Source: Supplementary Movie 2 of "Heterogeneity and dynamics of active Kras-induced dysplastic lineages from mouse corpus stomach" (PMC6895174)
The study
The authors grow organoid lines from the stomach corpus of Mist1-Kras(G12D) mice, in which active Kras is induced in chief cells by tamoxifen. Meta3 (metaplastic) and Meta4 (dysplastic) lines come from 3 and 4 months after induction. They test what Kras signalling does using Selumetinib, an inhibitor of MEK, which acts downstream of Kras.

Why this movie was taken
It belongs to the anchorage-independent growth test, with Meta4 organoids embedded in soft agar (so cited in the text; the supplement's list says only "3D cultures"). Label-free phase-contrast live imaging, no fluorescent marker. Four panels, each centred on one organoid: top two, DMSO vehicle; bottom two, Selumetinib 1 µM. The printed clock runs from 0 to about 69 h of 70 h (210 time points, about 20 min apart by the clock; the methods say 30 min). Scale bars 250 µm. Background brightness differs between panels.

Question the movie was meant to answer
How do the size, shape and integrity of Meta4 organoids change over about three days with vehicle or with the MEK inhibitor?

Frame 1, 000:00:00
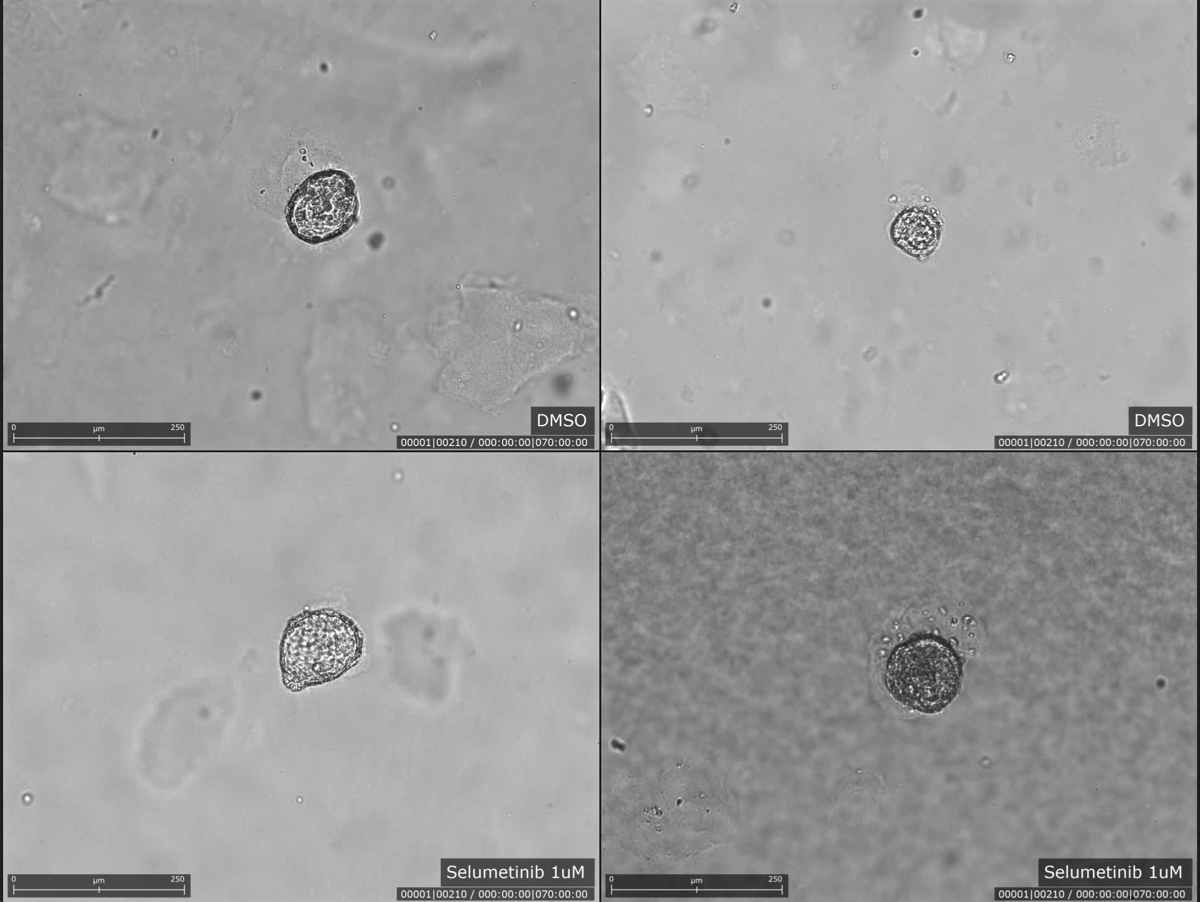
Each panel holds one Meta4 organoid, a small ball of dysplastic epithelial cells descended from corpus tissue in which chief cells were made to express Kras(G12D). This mutant stays GTP-bound and drives RAF, MEK and ERK, which in many epithelia promote cell-cycle entry, survival and changes in adhesion and motility. Normal epithelial cells usually need anchorage to matrix and tend to die by anoikis without it; in soft agar, which offers little integrin adhesion, continued growth is therefore a test of transformed behaviour. Selumetinib blocks MEK, so the experiment asks how much of that growth and integrity depends on signalling below Kras.

At time zero all four organoids are cohesive and have sharp borders. The larger vehicle organoid already shows a rim about 10 µm deep around a brighter granular interior, and one Selumetinib organoid has a similar thinner rim. These may be epithelial walls around filled lumens, although the curved edge of a solid ball also darkens the margin, so solid and hollow cannot yet be told apart. The vehicle organoids span roughly 105 and 70–75 µm and the Selumetinib ones about 115–120 µm, so growth must be judged against each one's own start. One treated organoid tapers at one side. Small round bodies lie beside several of them within a faint halo, probably shed or dying cells in residual gel or mucus. They appear in both conditions, so they cannot yet be read as a drug effect.

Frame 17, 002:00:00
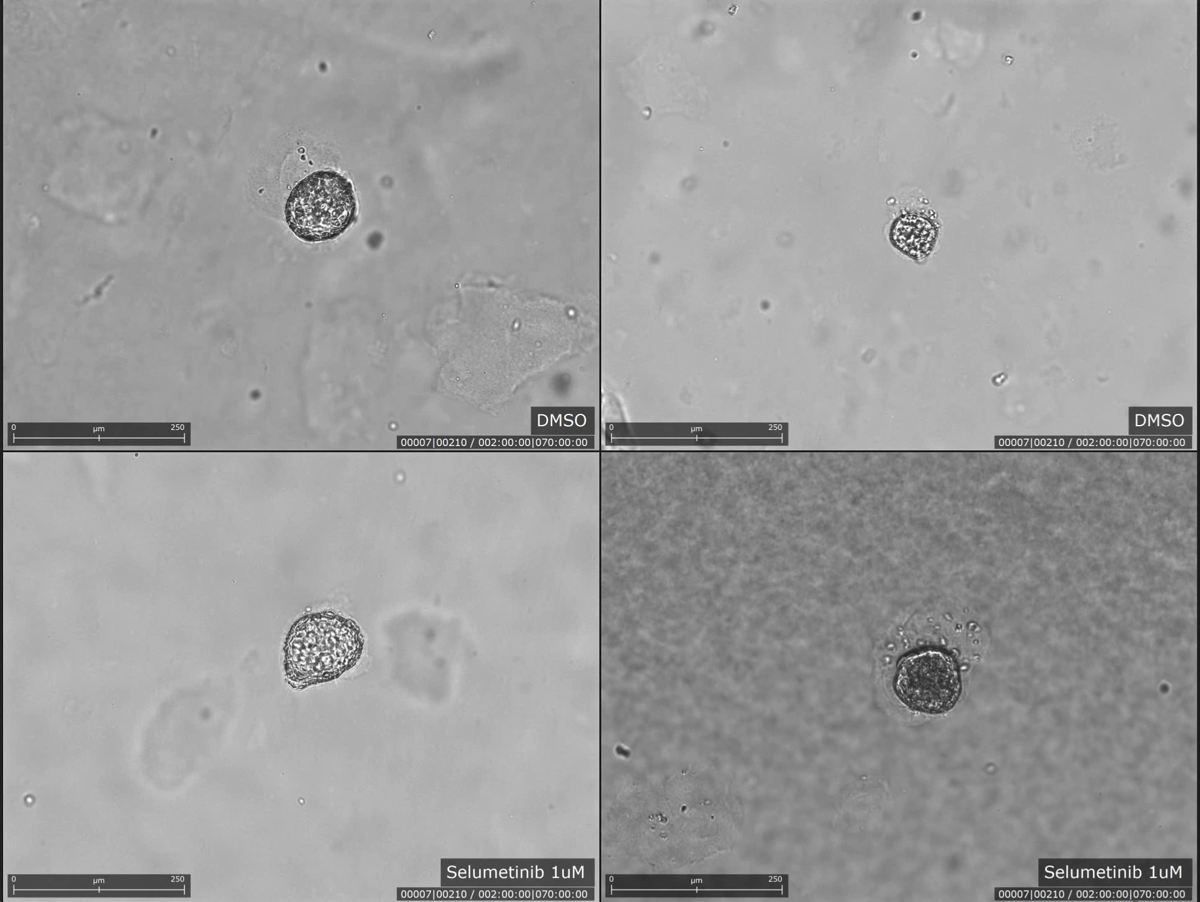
All four organoids are pulling in, with no net growth yet, as expected when two hours is only a small part of a typical mammalian cell cycle. The Selumetinib organoid with most shed bodies contracts most, from about 115 to 104 µm across, losing nearly a fifth of its cross-section, with much of the change in the first hour. Its margin draws back from the surrounding bodies and halo, which move only with the whole field, so this is real shrinkage rather than drift.

The tapered Selumetinib organoid contracts more slowly, from about 120 to 114 µm, a tenth of its cross-section, and keeps its taper. Each vehicle organoid loses about 6–7%; the larger rounds up, while the smaller becomes more pointed on one side.

Cells probably pull together through actomyosin tension acting on cell-cell junctions, although loss of luminal fluid or settling in the new gel could contribute. Mass cell loss is less likely, because no burst of new bodies appears. Contraction in every organoid suggests a shared response to embedding; it is stronger in the treated pair, but two organoids per condition cannot credit that to MEK inhibition.

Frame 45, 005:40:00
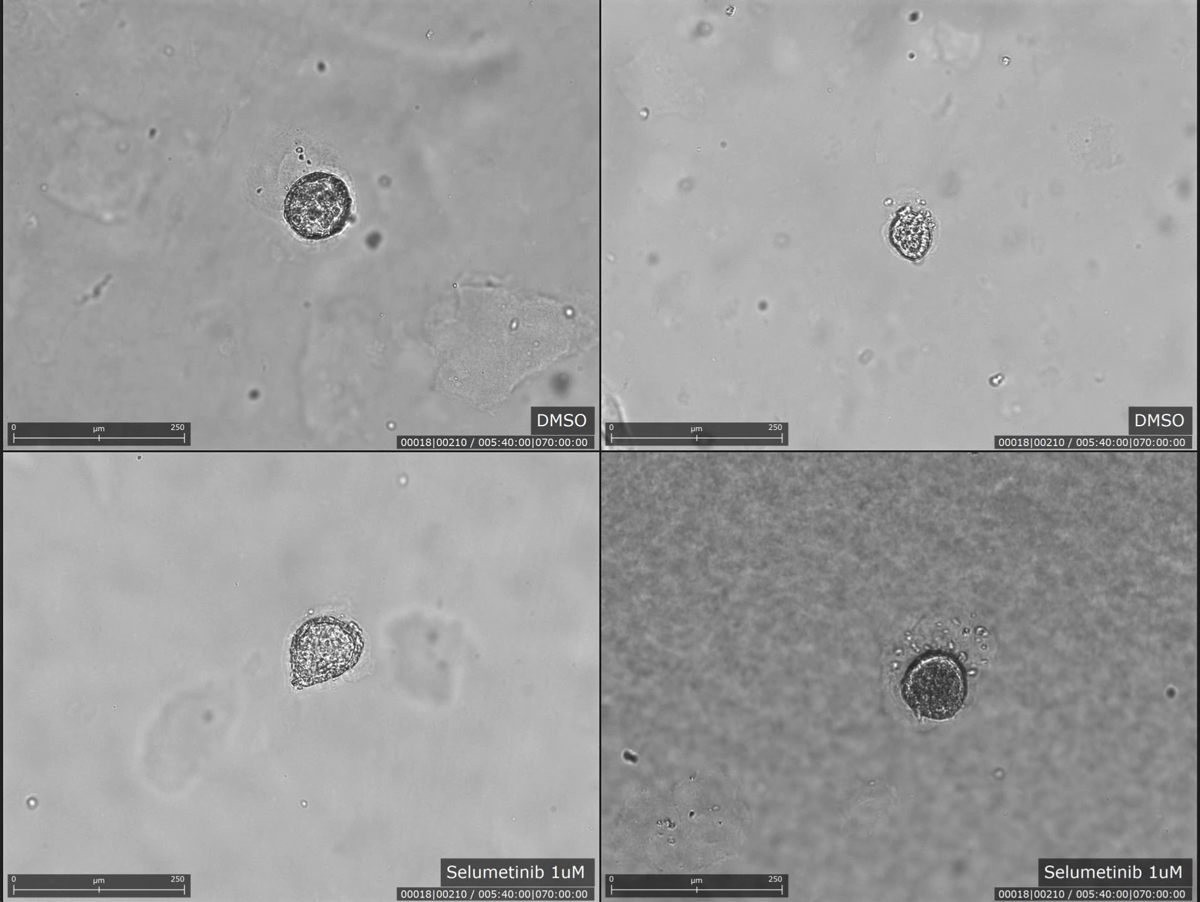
The organoids are still compacting rather than growing: after nearly six hours all four are smaller than at the start. The main change now is in the tapered Selumetinib organoid, which draws in from about 114 to 106 µm; its margin thickens and roughens, and its blunt taper sharpens to a corner. The treated organoid that contracted early has nearly stopped, at about 100 µm, so both treated organoids have now lost about a fifth of their cross-section. The shift in position of the early contractor is shared by nearby debris, so it is not migrating.

The larger vehicle organoid also compacts and rounds, to just under 100 µm, losing about 14% since the start. Compaction is therefore not specific to MEK inhibition, although it goes somewhat further with the drug. A rounder, tighter ball is what cortical tension and cell-cell adhesion would produce as they approach balance; loss of luminal fluid would shrink a filled epithelium in the same way.

The smaller vehicle organoid lengthens and narrows to about 65 µm with a more uneven margin, with only about 7% less cross-section than at the start, so its cells are probably rearranging or the cluster is turning in the gel. The shed bodies persist without an obvious burst, and all four organoids remain cohesive, so no loss of integrity can yet be linked to the drug.

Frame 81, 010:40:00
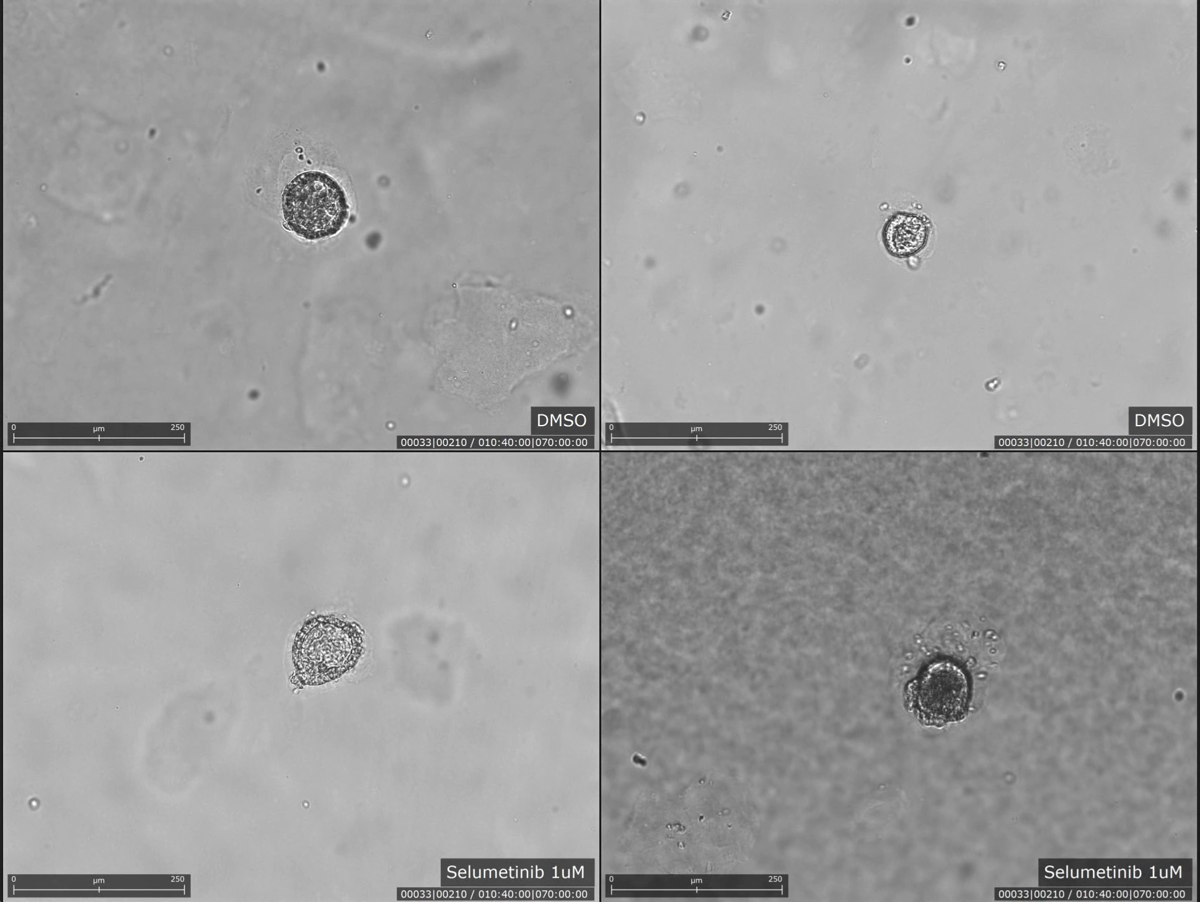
One Selumetinib organoid is beginning to lose cohesion at its surface, while the other reorganises into a thicker-walled epithelium. In the organoid that contracted early, a small bump appears by about eight hours on a side away from most of the shed bodies, then spreads into a lumpy crust of rounded, cell-sized units over a still-dense core. Its rounded form was therefore not a lasting balance. Overall width stays near 95–100 µm, so this looks like cells loosening rather than growth.

These cells are probably losing adhesion or dying. In sensitive lung cancer cell lines, selumetinib raises the pro-apoptotic protein BIM (PMC2946397), but without a death marker, live budding remains possible.

In the other treated organoid, a band of cells about 15–20 µm deep becomes visible around a paler granular interior, as if contraction had made its wall taller. Its outer margin is lumpy and its corner sheds a few small round bodies, but overall size holds at about 105 µm, so the loss is local.

The smaller vehicle organoid draws its tip back from a round body that already lay there, then rounds to about 70 µm with a smooth margin. The larger compacts only a little more. The two treated organoids thus already differ, so the loosening cannot be read as a simple drug effect.

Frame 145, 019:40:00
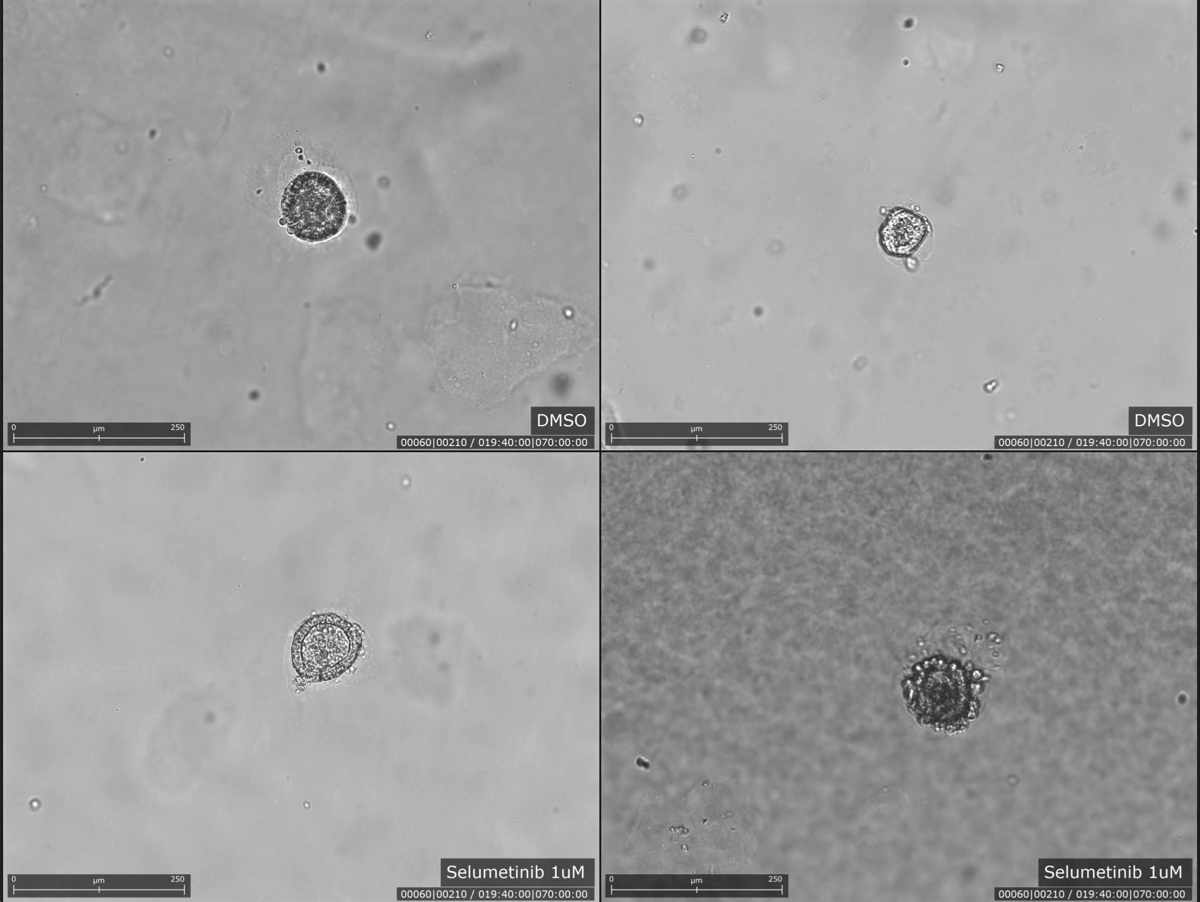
The two Selumetinib organoids now clearly diverge: one is coming apart at its surface, while the other is a layered epithelial ball. In the first, the rounded cells spread from one side around the whole circumference by about 15 hours, then stand out more separately. The outer span widens to roughly 110–120 µm around a dense core that gains no size, so this is loosening rather than growth. Weakened cell-cell adhesion, with or without apoptosis, is the likely cause; few units move far, perhaps because gel or mucus holds them.

The other treated organoid smooths its margin and stays near 104 µm. Its rim sharpens from about 13 hours into a continuous wall about 18 µm deep, with a crisp inner border around an interior holding several rounded, cell-sized bodies, probably cells shed into a lumen. A bead beside it keeps its focus, so this is epithelial organisation rather than refocusing.

The larger vehicle organoid stays at about 97 µm, but its outer zone now shows radial stripes, as tall cells side by side would, so it is probably a thick epithelium around a crowded centre. It also carries two small round bodies on its margin, so some shedding occurs without the drug. The smaller becomes angular, probably through rearranging cells. Neither has clearly grown by 20 hours, so a growth difference between conditions has not emerged.

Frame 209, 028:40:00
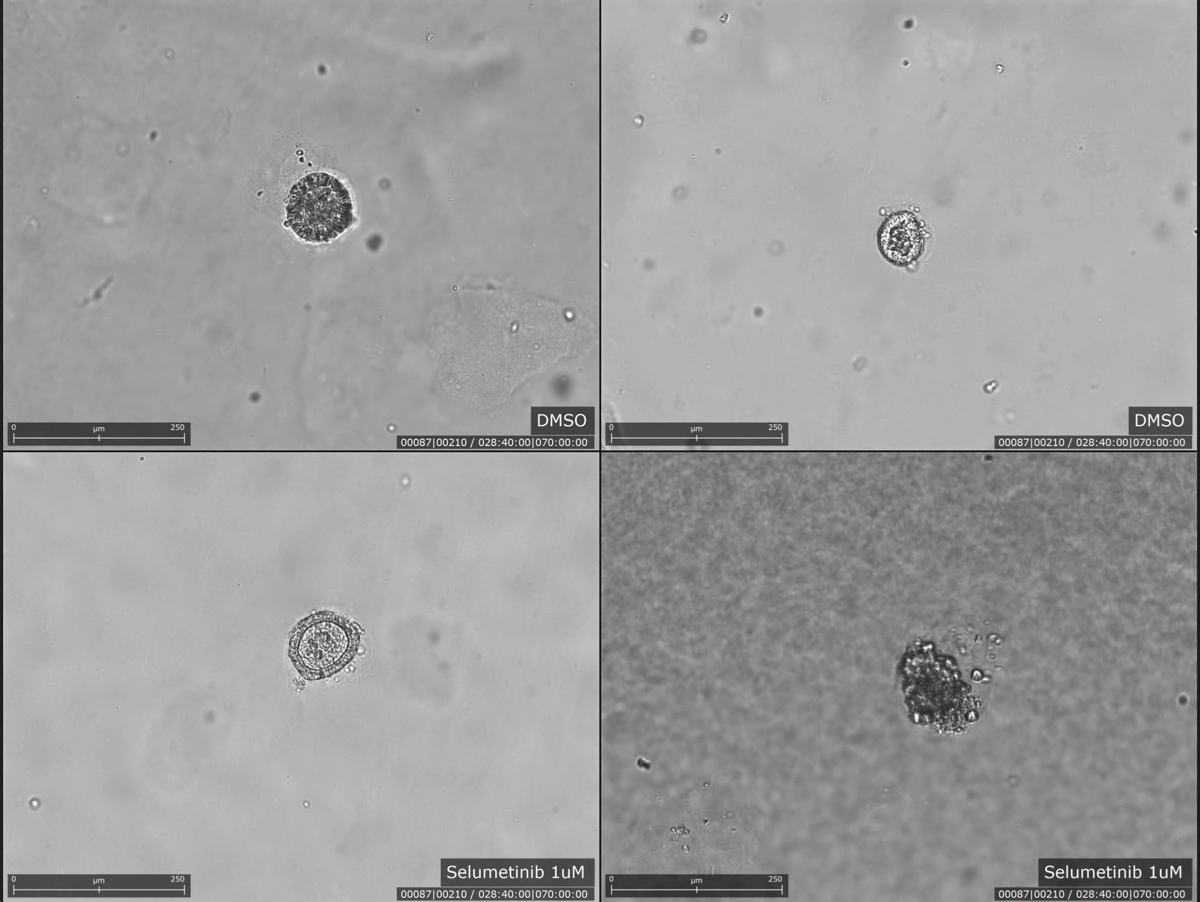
The Selumetinib organoid that was shedding cells at its surface is now losing its overall architecture. Its round core loses its clear boundary by about 24 hours, and the mass then becomes an irregular, elongated clump of rounded units, roughly 130–140 µm along its longest side. At least one unit stands clear on the side of the shed bodies. The loosening has therefore reached beyond the outer layer, probably as junctions fail and cells die. The slow pace over hours suggests cells detaching progressively rather than sudden rupture, but phase contrast cannot separate apoptosis from live dissociation.

The other Selumetinib organoid keeps its smooth wall, about 17 µm deep, around an interior with rounded bodies, near 104 µm, so the same drug exposure has not broken its epithelial organisation.

The smaller vehicle organoid loses its angular outline within a few hours and becomes oval with a visible rim, so that angularity was transient remodelling. Its cross-section is about a tenth larger than at 20 hours, which may be the first growth in the movie, although turning could also change its profile. The larger stays at about 97 µm with a slightly more scalloped margin, and its radially striped outer layer, about 17 µm deep, is now plain around a dark granular centre. The larger vehicle organoid and both treated ones have still not grown.

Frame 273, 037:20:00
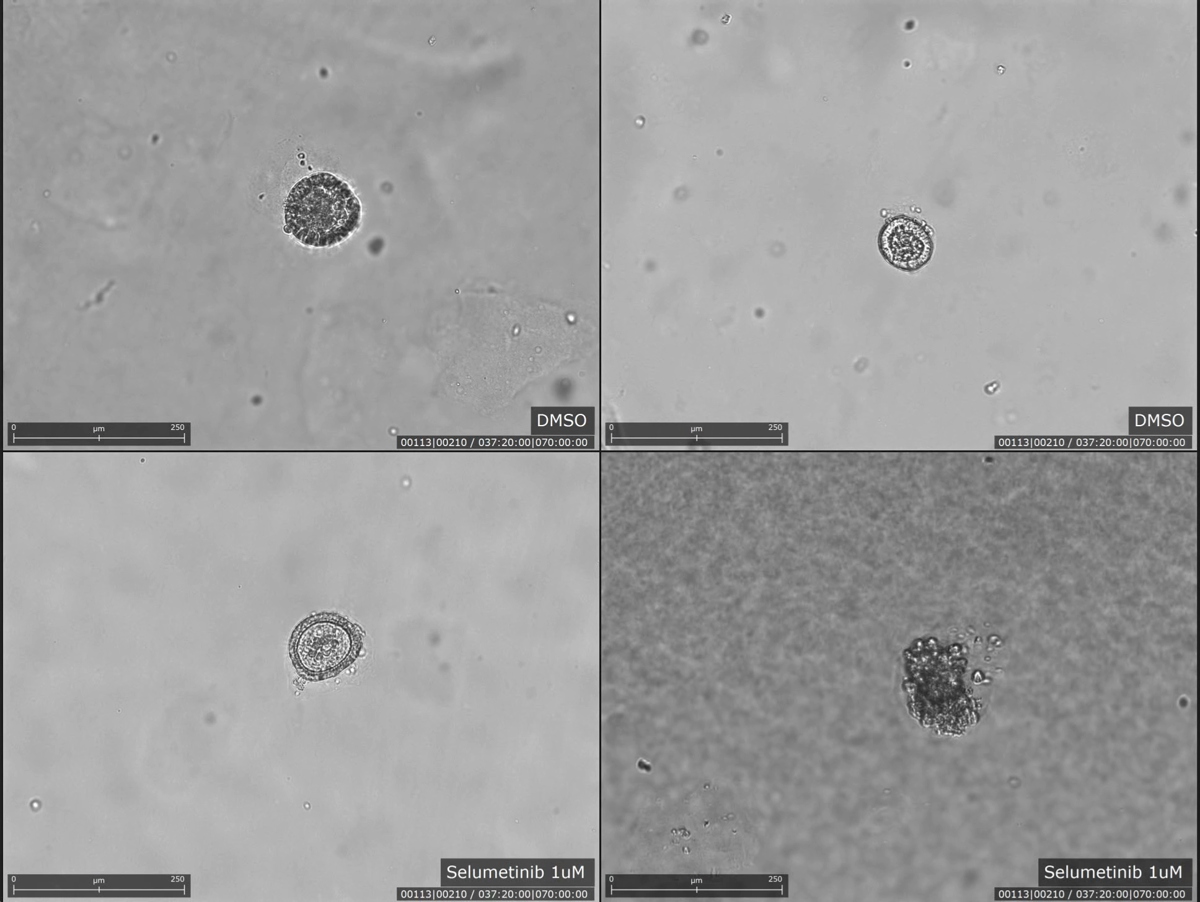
Both vehicle organoids are now enlarging, while neither Selumetinib organoid gains organised size. The larger vehicle organoid begins to widen at about 29–30 hours and goes from 97 to about 106 µm, back to its starting size. Its striped outer layer keeps its depth of about 17–18 µm around a still-crowded, dark centre, so the layer itself has gained material. The smaller fills out from an oval of roughly 70 by 85 µm to about 80 by 85 µm, and its rim becomes a clearer wall around a granular interior. Cell division probably contributes, but cell enlargement, or fluid or shed cells filling a lumen, could widen them too; no mitoses can be resolved.

The intact Selumetinib organoid stays near 104–105 µm. Its wall thins slightly, to about 15 µm, as the lumen widens inside an unchanged outline, so its cells keep their epithelial organisation without net growth, as reduced MEK–ERK-driven proliferation would predict. In KRAS-mutant colorectal organoids, blocking EGFR together with MEK mainly arrested the cell cycle, with little death (PMC5127645).

The other remains a ragged clump of rounded units, which shift and resettle without dispersing, so its breakdown has slowed. Two organoids per condition make the growth difference suggestive only.

